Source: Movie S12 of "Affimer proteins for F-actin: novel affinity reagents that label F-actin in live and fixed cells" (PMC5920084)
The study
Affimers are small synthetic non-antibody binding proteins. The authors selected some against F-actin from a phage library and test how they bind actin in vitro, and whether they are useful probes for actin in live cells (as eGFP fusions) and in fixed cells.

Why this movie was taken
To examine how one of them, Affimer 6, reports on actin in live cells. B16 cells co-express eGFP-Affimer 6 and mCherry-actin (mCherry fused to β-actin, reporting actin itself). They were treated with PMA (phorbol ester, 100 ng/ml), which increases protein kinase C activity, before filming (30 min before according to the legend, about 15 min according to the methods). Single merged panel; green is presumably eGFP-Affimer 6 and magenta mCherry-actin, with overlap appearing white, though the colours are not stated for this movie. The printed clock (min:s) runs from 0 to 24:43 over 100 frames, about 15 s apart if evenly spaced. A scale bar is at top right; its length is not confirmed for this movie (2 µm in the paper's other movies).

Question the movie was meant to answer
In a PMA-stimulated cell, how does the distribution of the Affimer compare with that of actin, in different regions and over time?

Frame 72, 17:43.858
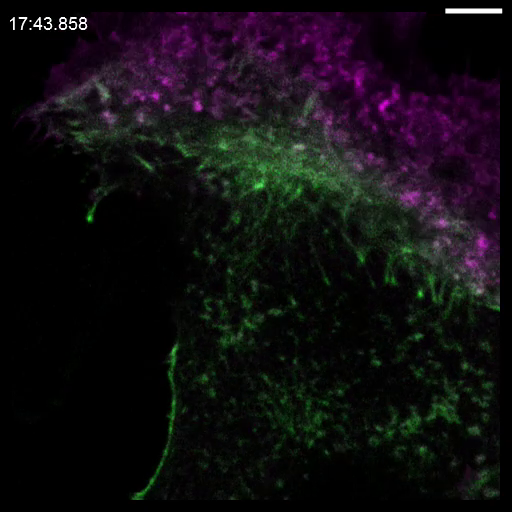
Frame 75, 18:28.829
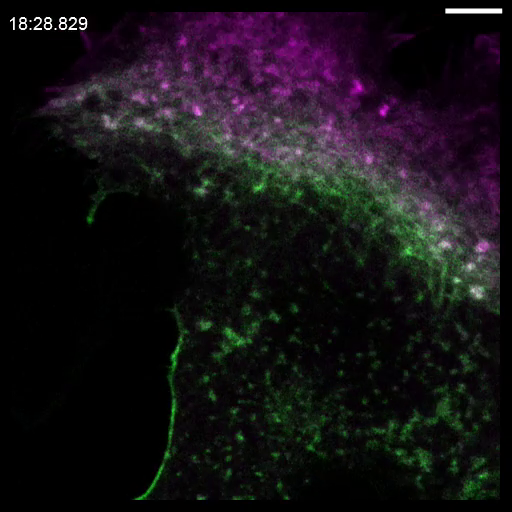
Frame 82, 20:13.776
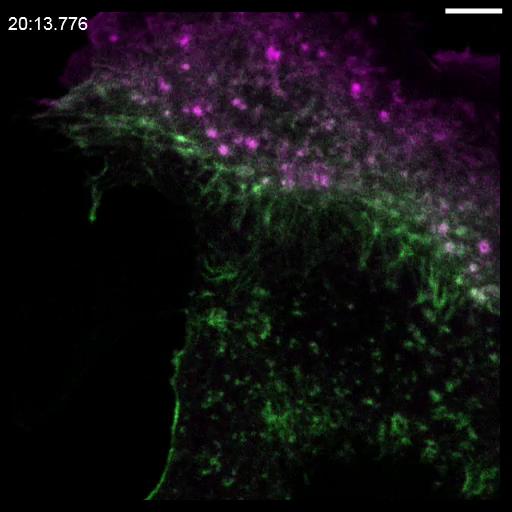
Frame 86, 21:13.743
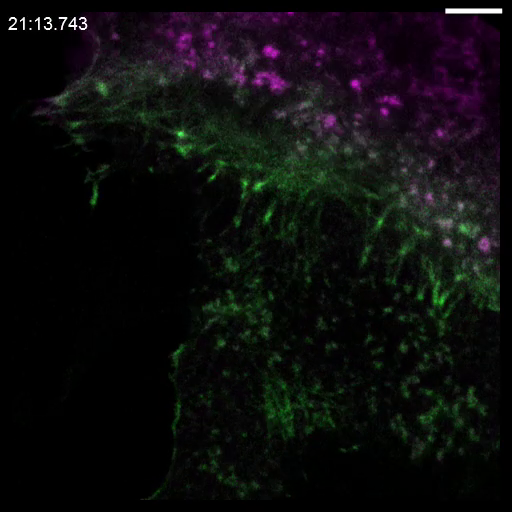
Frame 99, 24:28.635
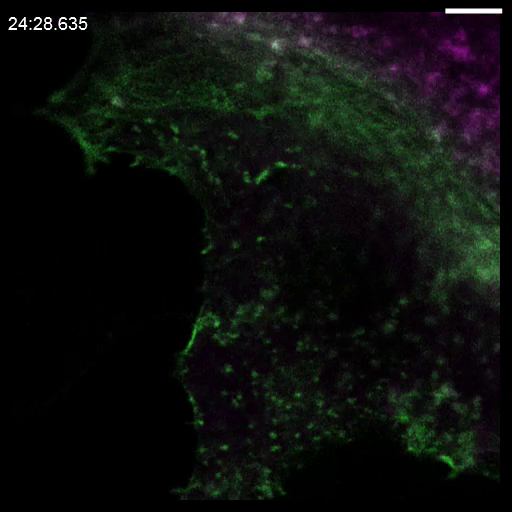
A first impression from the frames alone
Foci change from actin-rich to Affimer-bearing in place, rear pair first. Seen: two foci strongly dominated by actin at 20:13 sit at almost the same positions at 20:28 but look mixed or Affimer-leaning, while two neighbours just ahead stay actin-rich. By 20:58 all have gone and Affimer mesh fills the site. Focus drift would not easily change marker ratio in two foci and spare their neighbours one focus-spacing away. Inference: a conversion front may sweep forward through the field. As a core stops turning over or loses its branched architecture, its residual filaments become able to hold the probe, or invading mesh replaces them. If the first is right, the Affimer/actin ratio could act as a live readout of the state of a single actin focus, which the background does not propose.

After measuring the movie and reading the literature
Some dying actin spots briefly gain Affimer
In one cell, two dot-like actin structures at the rear of a field of such dots briefly brightened for the actin probe Affimer 6 while their actin signal halved, and a minority of other vanishing dots (19 of 142 counted track ends) showed a similar rise.

Not tested, and not testable here: mechanism. There is one cell, one focal plane, 15 s sampling, and no other movie with both markers.

What is seen is narrow and real. PMA-treated B16 cells carry actin-rich dots about a micrometre across. At two dots at the rear of the field, actin roughly halves between frames 82 and 83 while Affimer 6 rises by 22% and 82% in integrated signal, or about 70-80% at the peak. The signals stay co-centred within half a pixel, then both fade. Remote Affimer puncta keep their colour ratio, so this is not rescaling. The neighbours are not cleanly spared: two had begun to shift in the same frame, one shifted at 84 and one at 85.

How common is it? A rise above 25 units occurred at 19 of 142 track ends, 0 of 142 starts, 29 of 513 interior points and 30 of 1136 positions just beside the ends. It is therefore enriched at dying foci, yet 123 of 142 ends lack it and the median end shows none. In 13 of the 19 the surrounding green mesh also rose; requiring steady background leaves 6 of 142 against 8 of 513 (p=0.09). Affimer-defined ends show no lag, and across 29 foci in this frame pair actin loss did not predict Affimer gain.

Foci do vanish in a rear-to-front order here (30 ends, rho 0.73, p=0.0005) and in two of three other windows. That is a dissolution front; a conversion front is not shown. Rear dissolution of podosomes is already known (PMC5802837).

My preferred reading, about 45% and only for foci like the pair, is that beta-actin leaves first and residual or remodelling filaments hold the probe briefly. It fits the paper's inference that Affimer 6 favours stable actin and the two-module podosome core (PMC6858452). Mesh invasion and a vertical shift of a cap or shell remain open, each about 25%; focus was changing at the time. Slow exchange (half-time 14.7 s) may shape the delay.

The source's Figure 9 ends at 14:45, and neither it nor the passages read report the switch. Nearest precedent: supervillin at dissolving podosomes. What is new is a synthetic probe rising in place as actin falls. Its use as a general readout of focus state is not supported.

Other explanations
1) Affimer-rich mesh growing into or remodelling at the site, about 0.25. FOR: in 13 of 19 rises local green background rose >=1.3-fold (median of all 19 is 1.75), and some become elongated fibres. AGAINST: A and B are compact and co-centred; mesh fills the site only at 84-85; rises are rarer 11 px away.
2) Vertical effect, about 0.25: core shortening or membrane lifting brings an Affimer-bearing cap or shell into the plane. FOR: focus is really changing, sharpness 0.0117>0.0224 over frames 78-86 and remote green dims. AGAINST uniform drift: remote red/green ratio flat, E and 9 surviving foci (+0.6) unchanged at 83. Local lifting is not excluded.
3) Slow probe exchange alone, about 0.05: half-time 14.7 s can shape persistence; unselective loss of filaments would give no absolute rise (inference).
4) Dequenching of eGFP by loss of mCherry, display or channel delay: remote ratio argues against display; delay cannot create a rise; dequenching untested, judged unlikely.

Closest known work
Nearest: PMC5802837 (opened, passages): supervillin is prominently recruited to dissolving podosomes, podosomes dissolve at the back in migrating macrophages, and beta-actin-rich precursors differ from rear successors. Same: a marker gained at dissolution, rear dissolution. Differs: a myosin activator in macrophages; there LSP1 and Lifeact followed similar dynamics. New here: a synthetic F-actin probe rising in place as beta-actin falls.
PMC5920084 (opened, source): static preference of Affimer 6 for stable actin; not the change over time.
PMC6858452 (opened, passages): two-module podosome core; no such switch in the passages read.
PMC5062568, PMC10202956 (abstracts seen in search, not opened): coordinated podosome dynamics in clusters. PMC4443854 (not opened): ordered Coronin, Cofilin, AIP1 in vitro.

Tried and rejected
Global display change: rejected. Uniform focus drift: focus changes but does not explain selectivity. Separate structure entering from the side: centroids coincide at 15 s sampling. Universal lag of Affimer: half-loss later in 48, earlier in 19, equal in 25 of 92 actin-defined ends, but no lag for 107 Affimer-defined ends; cross-correlation only 0.44 at +1 vs 0.35 at -1 frame. Single-step test (Affimer up >=20 with actin down >=30): 7/142 ends vs 0/770 interior steps, but interior tracks are selected not to lose actin, so the zero is partly built in; likewise the 0 of 770 for larger steps. The 11 px control may have lower contrast variance than foci. Interior points are not independent. A check printed nothing and was rewritten as a check.

